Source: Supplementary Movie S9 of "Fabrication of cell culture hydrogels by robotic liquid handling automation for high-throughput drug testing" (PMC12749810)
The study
The authors use a liquid-handling robot to dispense and re-aspirate fish gelatin precursor, crosslinked with transglutaminase, to make thin, soft hydrogel layers in standard multiwell plates, and image human HaCaT keratinocytes grown on them.

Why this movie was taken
It is a live fluorescence test on gels cast in an imaging-grade 384-well plate; no drug treatment is mentioned. It follows a cluster of engineered HaCaT cells. Actin (RFP-LifeAct) is gray. Nuclei carry the FUCCIplex cell cycle sensor: cyan in G1, magenta in S/G2/M. Nuclear outlines are segmentation masks coloured by cell cycle phase; the white lines in the nuclei are probably the tracks, drawn backward in time. Single panel, after a title card. Widefield, 40x silicone oil objective, one image every 15 min for 18 h; clock in minutes. Scale bar 25 µm.

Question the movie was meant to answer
What do the cells of a cluster on the hydrogel do over 18 h, in shape, position, number and cell cycle colour, and can each nucleus be followed?

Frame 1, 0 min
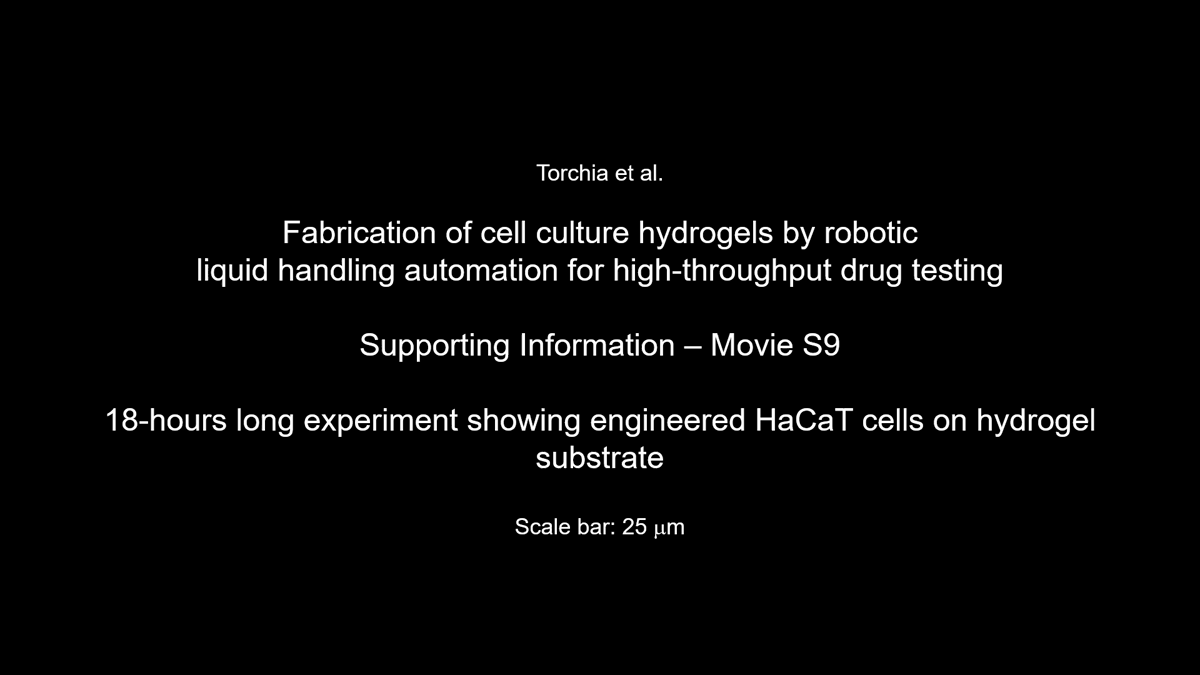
HaCaT cells are immortalised human keratinocytes that normally grow as cohesive epithelial islands. Cadherin junctions coupled to cortical actin hold neighbours together, while integrins grip the substrate and cells at the island's edge push out actin-driven lamellipodia. Here the substrate is a thin, soft layer of transglutaminase-crosslinked fish gelatin, a collagen derivative that should offer integrin-binding sites. In other epithelia, soft substrates limit spreading and traction and favour compact clusters, so how far these cells flatten and migrate is an open question.

LifeAct reports filamentous actin at the cortex, junctions and protrusions. The FUCCIplex sensor exploits timed protein destruction: in FUCCI designs generally, a Cdt1-based probe accumulates in G1 and is degraded around S-phase entry, whereas a geminin-based probe persists through S/G2/M until APC/C destroys it at the end of mitosis. A nucleus switching from the G1 to the S/G2/M reporter has therefore committed to replication, and a reset to G1 should follow division. Over 18 h, somewhat less than one typical HaCaT cycle, only some cells would be expected to divide.

This opening frame is a title card, so it shows no cells; the cluster's starting shape, cell number and cycle phases remain unknown.

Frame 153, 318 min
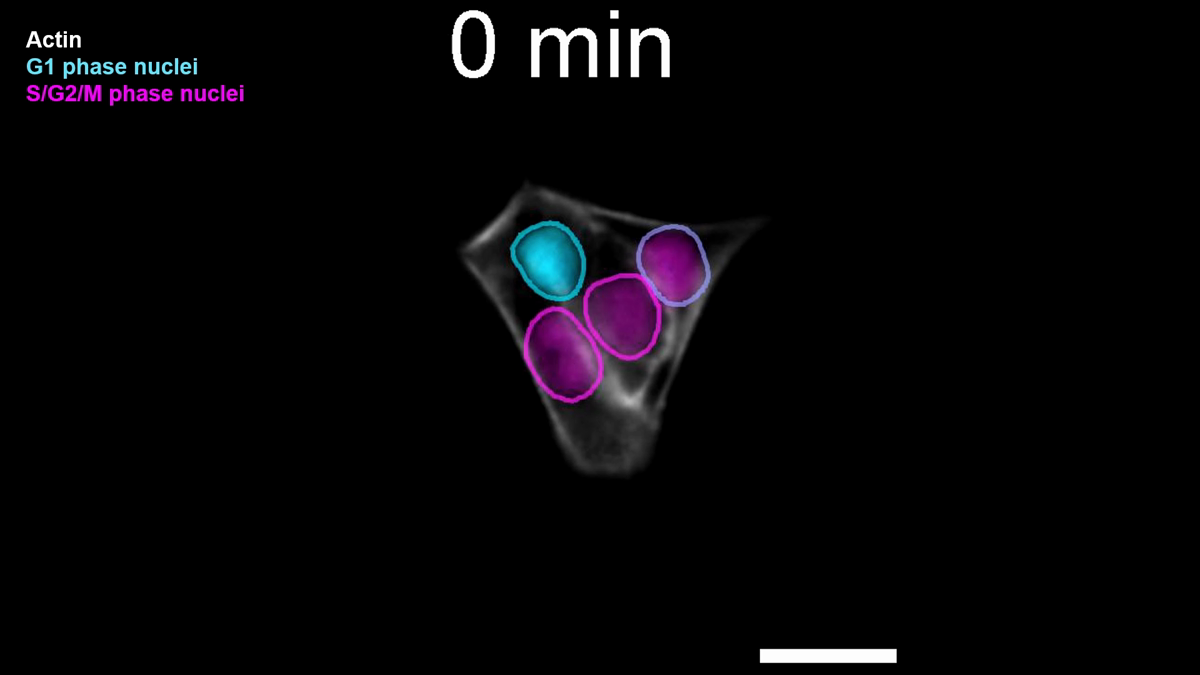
By the movie's own clock this is 0 min, so the frame gives the cluster's starting state: four nuclei in a cohesive island roughly 55 µm across, already adherent and under tension. LifeAct marks thin peripheral actin cables that run straight or bow slightly inward between pointed corners. This is the shape expected when actomyosin pulls between a few anchored sites, so the gel probably offers enough integrin binding to resist contraction. One end instead forms a blunt, diffuse actin lobe, possibly a lamellipodium. Brighter actin inside the island may be cell–cell junctions, though widefield blur leaves the boundaries unclear.

The cells are not synchronised. One nucleus carries the G1 reporter and two carry S/G2/M. The fourth looks mainly S/G2/M but has an intermediate-coloured outline, so it may have recently entered S phase. It and the G1 nucleus are somewhat smaller than the other two, which fits nuclear growth through the cycle. Those larger two are the likeliest to divide first.

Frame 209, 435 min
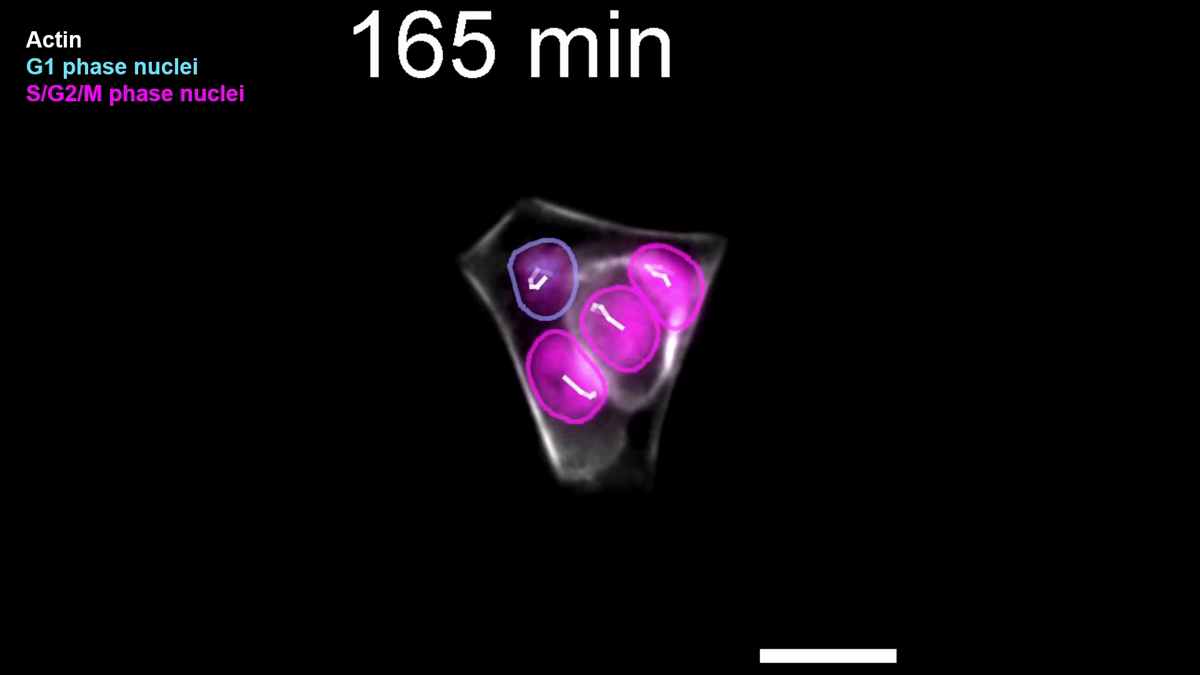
The G1 cell begins its G1-to-S transition during this interval. Its G1 reporter falls by nearly two-thirds by 30 min and about 85% by 45 min, and is barely detectable at 75 min, while S/G2/M signal builds slowly from 45 min. This order fits rapid proteolysis of the G1 probe near replication onset, while the geminin-type probe must be synthesised anew now that APC/C-Cdh1 is presumably off. The handover is not clean, however: a weak G1 signal, roughly a tenth of its starting level, is still there at 165 min, and the nucleus keeps an intermediate outline. FUCCI designs whose G1 probe is an SCF-Skp2 target highlight the G1/S transition itself [PMC10958192], so this dual signal may be that stage. The other three nuclei grow brighter, probably as the same S/G2/M probe accumulates, and the one suspected of recent S entry is classed fully S/G2/M by 60 min. None has divided.

The island keeps its taut outline and stays in place, although its blunt end retracts and re-extends by 45 min and one corner repeatedly shortens and lengthens. Inside, the cells jostle: the nucleus nearest the blunt end shifts about 9 µm and then partly returns. Curved actin bands between nuclei, probably junctions, rearrange too, suggesting fluid neighbour contacts within an anchored, contractile border.

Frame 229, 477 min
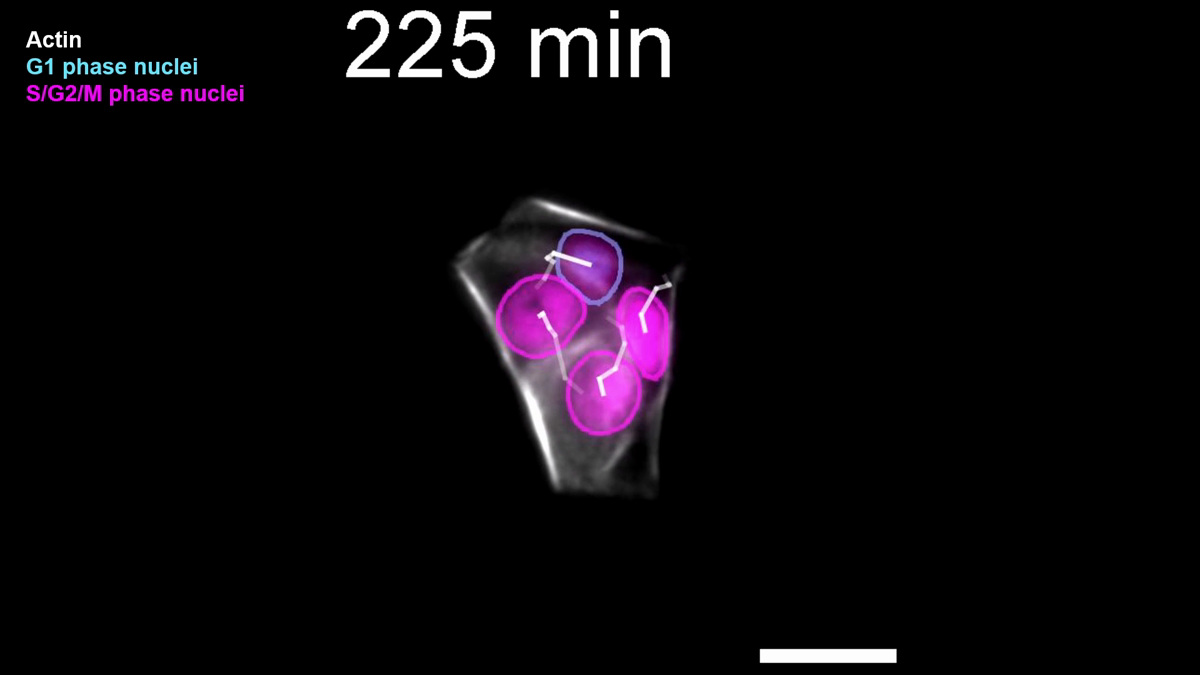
The island has begun to rotate within its own outline. All four nuclei turn in the same clockwise sense, each displaced about 9–12 µm in an hour, though not in lockstep: the nucleus nearest the blunt end moves first, and the late G1/S nucleus makes most of its move in the last 15 min. Other epithelial clusters rotate as coordinated groups even when nothing confines them [PMC9943890]; cells that polarise against their neighbours while staying joined probably drive something similar here.

The border remodels too. One corner withdraws about 9 µm, probably because its adhesions released. The nearby nucleus narrows against the edge, which fits compression, though tilting could look similar. The actin cable on that side dims as the opposite one brightens, suggesting a shift in contractile load.

No cell divides. The late G1/S nucleus still shows both reporters, its G1 signal now about a fifth of the starting level while its S/G2/M signal keeps rising, so its transition is unfinished.

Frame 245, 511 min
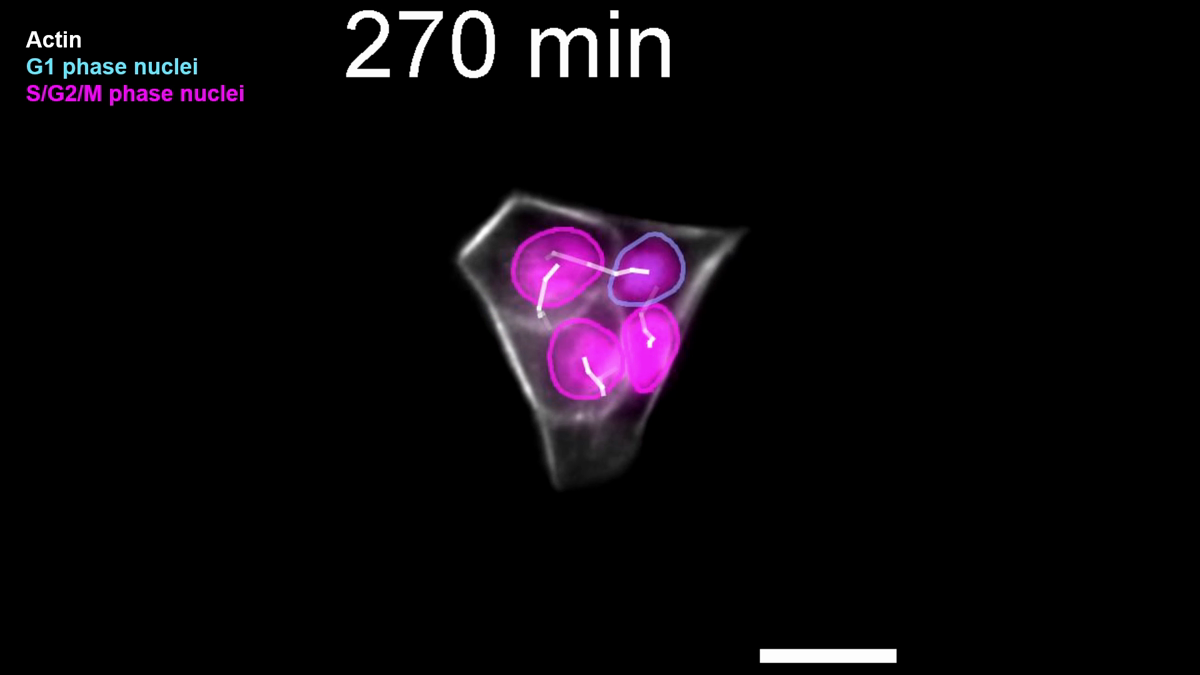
The island keeps rotating clockwise as a cohesive sheet, strengthening the case for coordinated migration. The late G1/S nucleus travels about 10 µm, the one behind it about 9 µm, the one nearest the blunt end about 7 µm and the fourth only about 3 µm, so the cells still move unequally.

The withdrawn corner re-extends by about 13 µm, mostly within the first 15 min, and the late G1/S nucleus follows. New adhesion there probably lets that cell pull itself forward. The blunt end meanwhile loses its outer corner and its actin dims, suggesting retraction. The long edge cable also dims while the once diffuse side opposite the blunt end sharpens into a straight cable, so contractile load is probably being redistributed. Curved actin bands become clearer between nuclei and the blunt end, plausibly cell borders.

No cell divides. The late G1/S nucleus still carries both reporters, but the G1 signal slips from about a fifth to a seventh of its starting level as the S/G2/M signal rises, so the cell is still moving toward S/G2/M rather than stalled between them.

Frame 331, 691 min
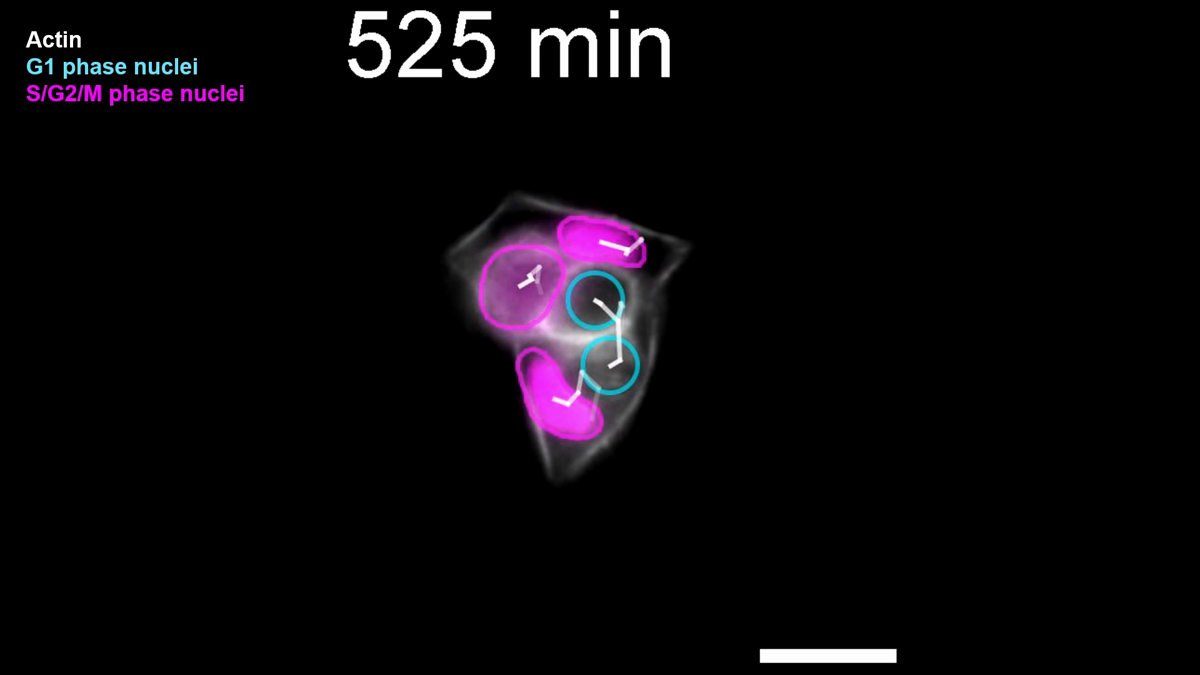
The first cell completes mitosis and a second is dividing. The nucleus formerly nearest the blunt end is intact at 435 min; by 465 min its S/G2/M reporter has spread through a larger, rounded region, the sign of nuclear envelope breakdown. By 510 min two daughters are marked about 11–12 µm apart with bright actin between them, probably a furrow or new junction. Both are tracked as G1 but nearly dark, as expected if APC/C has destroyed the geminin-type probe before the G1 probe returns; their identical circular outlines are probably placeholders, not measured nuclear borders. The cell with the largest nucleus at 270 min shows the same dispersal from 495 min and is still mitotic. Neighbouring nuclei are squeezed into ovals and one bends, probably under pressure from mitotic rounding.

The late G1/S cell finishes its transition: its G1 signal drops to almost nothing by about 300 min. Its outline switches to S/G2/M only at 450 min, so the class label lags the biology.

Rotation loses coherence before any mitosis. From about 345 to 420 min that nucleus backtracks about 8 µm along its edge, the one behind it also reverses, and another slides into the blunt end. That end shortens by about 10 µm as the first cell rounds, then regrows as a point, and the peripheral cables dim.

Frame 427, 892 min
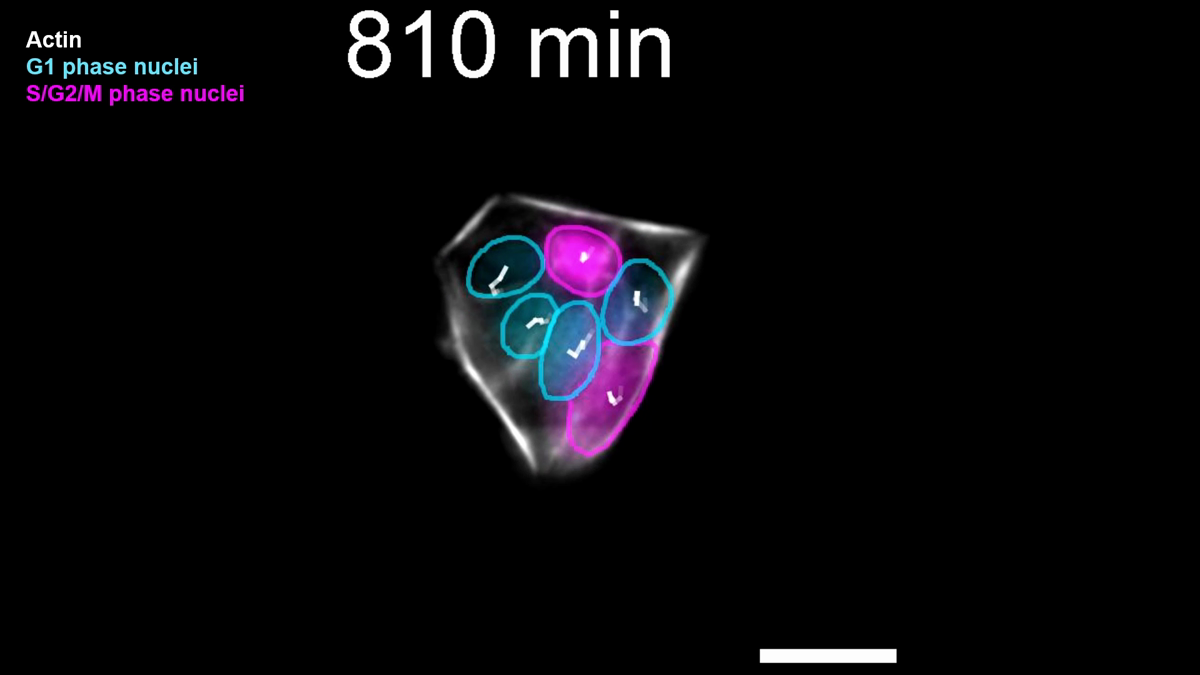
The second mitosis finishes and a third begins, so the island now holds six cells. By 540 min four daughters are tracked as G1, at first dark. The G1 probe then returns unevenly: it is clear in one daughter of each division by 735–750 min and visible in all four by 765 min, roughly 3–4 h after each division. This delay supports the earlier reading that APC/C clears the geminin-type probe before the Cdt1-type probe reaccumulates. The purplish tint in two daughters deepens just as their neighbour's nucleus opens, so it is probably blur, not S-phase entry.

The cell in the blunt end has an intact, bright nucleus at 795 min, but by 810 min its reporter has spread through a larger region, as expected after nuclear envelope breakdown. The end it occupies loses its flat tip and withdraws about 3 µm, a milder form of the retraction seen at the first division. Only the late G1/S cell keeps an intact S/G2/M nucleus.

After the second division the cells respread: the island's area grows from about 1,400 to 1,800 µm², somewhat more than it covered at the start. Nuclei barely circulate after about 720 min. Peripheral cables brighten again, suggesting that border tension recovers.

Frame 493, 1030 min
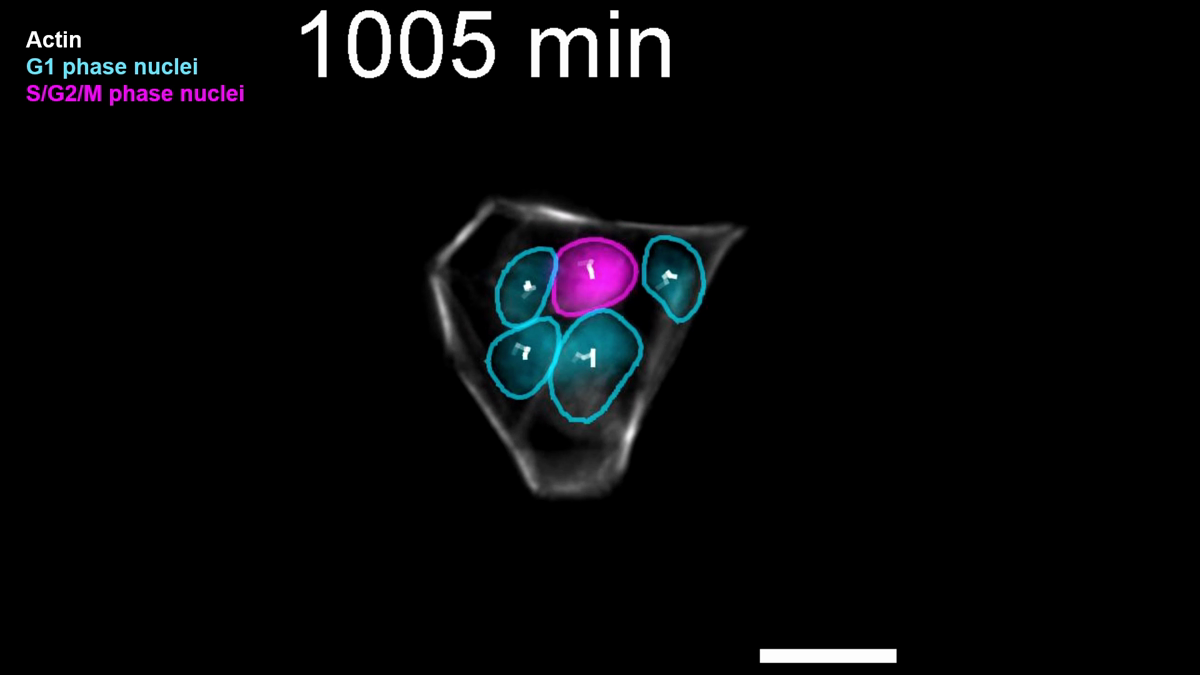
The third mitosis probably exits, but its outcome cannot be resolved. The dividing cell's dispersed S/G2/M reporter fades through 825–855 min and is gone by 870 min, as expected if APC/C destroys the geminin-type probe. Bright actin beside it at 840 min could be a furrow, but no daughter pair is outlined, and tracked nuclei fall from six to five. New daughters should still be dark at this stage, so they may simply be unsegmented; death or loss from focus is not excluded.

The nearest G1 nucleus moves about 9 µm toward the blunt end between 825 and 855 min and returns by 915 min. Its G1 signal makes the same trip as its outline, so the nucleus itself is probably displaced, perhaps by the dividing cell, although its swollen and then shrunken outline shows that segmentation also falters.

The purplish tint in the two G1 neighbours vanishes with the dispersed reporter, strongly supporting blur. All four earlier daughters remain in G1, and the late G1/S cell stays in S/G2/M without dividing.

The blunt end regrows a flat tip from 840 min, probably by respreading after mitotic rounding. Another corner lengthens about 7 µm, a nucleus follows it, and the adjoining edge bows inward, consistent with tension on a new anchor. The island now covers about 2,000 µm², so it has kept spreading.

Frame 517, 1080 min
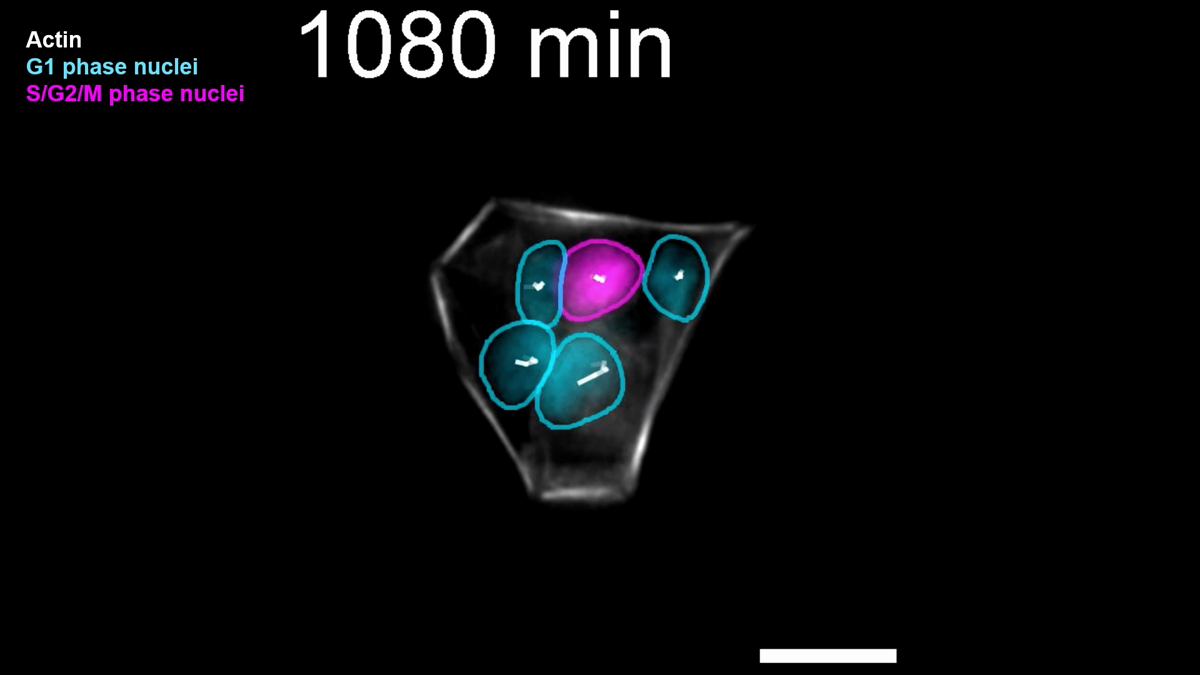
The outcome of the third mitosis stays unresolved. At 1005 min the large G1 outline held probe only in the half away from the blunt end; the other half was actin-rich and dark, so a probe-poor daughter could lie under the same mask. Between 1035 and 1080 min the dark half gains G1 signal while the opposite side loses it, and the outline shifts about 4 µm in a single step with it. One nucleus sliding toward the blunt end explains this most simply. Probe returning in a hidden daughter would fit the 3–4 h delay seen before, but is not shown. A faint G1 trace outside the outline is only about a tenth as bright as the nucleus and could be blur.

The blunt end widens from roughly 15 to 18 µm as one corner advances, and its diffuse actin condenses into a straight cable, suggesting respreading followed by contraction between new anchors.

The late G1/S cell ends undivided, about 13 h after its G1 probe disappeared, while an adjacent G1 nucleus narrows against it. Thus four cells became six, and seven if the third division produced two surviving daughters, within one anchored island, but only five nuclei are tracked.

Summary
This HaCaT island behaves as a cohesive, contractile sheet: peripheral actin cables pull between a few anchored corners while cells rearrange and divide inside. At 0 min (movie clock) it holds four unsynchronised cells, one in G1 and three with S/G2/M reporter. The G1 cell loses about 85% of its G1 probe by 45 min, keeps a weak remnant until about 300 min, then stays in S/G2/M and never divides. From about 165 to 270 min the nuclei circulate clockwise, unequally, while one corner withdraws and re-extends. Coherent rotation is lost by about 345–420 min, before any mitosis. The first cell is in mitosis by 465 min and has two daughters by 510 min; the second enters by 495 min and has two by 540 min. The third enters by 810 min and loses its S/G2/M reporter by 870 min. Daughters start dark and regain G1 probe after roughly 3–4 h, consistent with APC/C clearing the geminin-type probe before the Cdt1-type probe returns. The island's area dips to about 1,400 µm² around the first two divisions, then grows to about 2,000 µm², roughly a quarter above its start.

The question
The movie answers this partly. The cluster stays cohesive and in place: its corners end within roughly 9 µm of their 165 min positions, despite local retraction and regrowth, and the island spreads modestly. Nuclei circulate at 165–270 min, then settle after about 720 min. Four cells become six by 540 min, and seven by the end if the third division gave two surviving daughters. Cell cycle changes are clear at the first two divisions (450–540 min) and in G1 probe recovery by 765 min. Not every nucleus can be followed. Tracks hold for bright interphase nuclei, but dark daughters are at first marked only by identical circles, the G1-to-S/G2/M label lags probe loss by over 2 h in one cell, and from 870 min only five nuclei are outlined, with no identified daughter of the third division.

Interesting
1. The original G1 cell carries both reporters for hours, then stays undivided for about 13 h with S/G2/M reporter alone. It could have slow S-phase entry or a G2 delay, but the third cell to divide also spent over 13 h in S/G2/M, so a long S/G2 may be normal here. The dual signal is fairly certain, a delay is not. A PCNA reporter, EdU and γH2AX staining, and a light-dose control would separate these.

2. The blunt end retracts by about 10 µm around the first mitosis and 3 µm at the start of the third, and respreads afterwards. Rounding cells may release adhesions and lower border tension. The timing is suggestive, but the end also retracts about 5 µm before any mitosis, and a different cell occupied it at the first division. Traction force microscopy with labelled paxillin, across many divisions, would test this.

3. Rotation loses coherence before the first visible mitosis, so division is unlikely to have started the loss. Shared polarity may simply be short-lived in so few cells, and later crowding or mitotic disruption may keep rotation from resuming, although the island also spreads. This is a guess from one island. Blocking S-phase entry, or comparing islands seeded with four or seven cells on equal adhesive areas, would distinguish these.

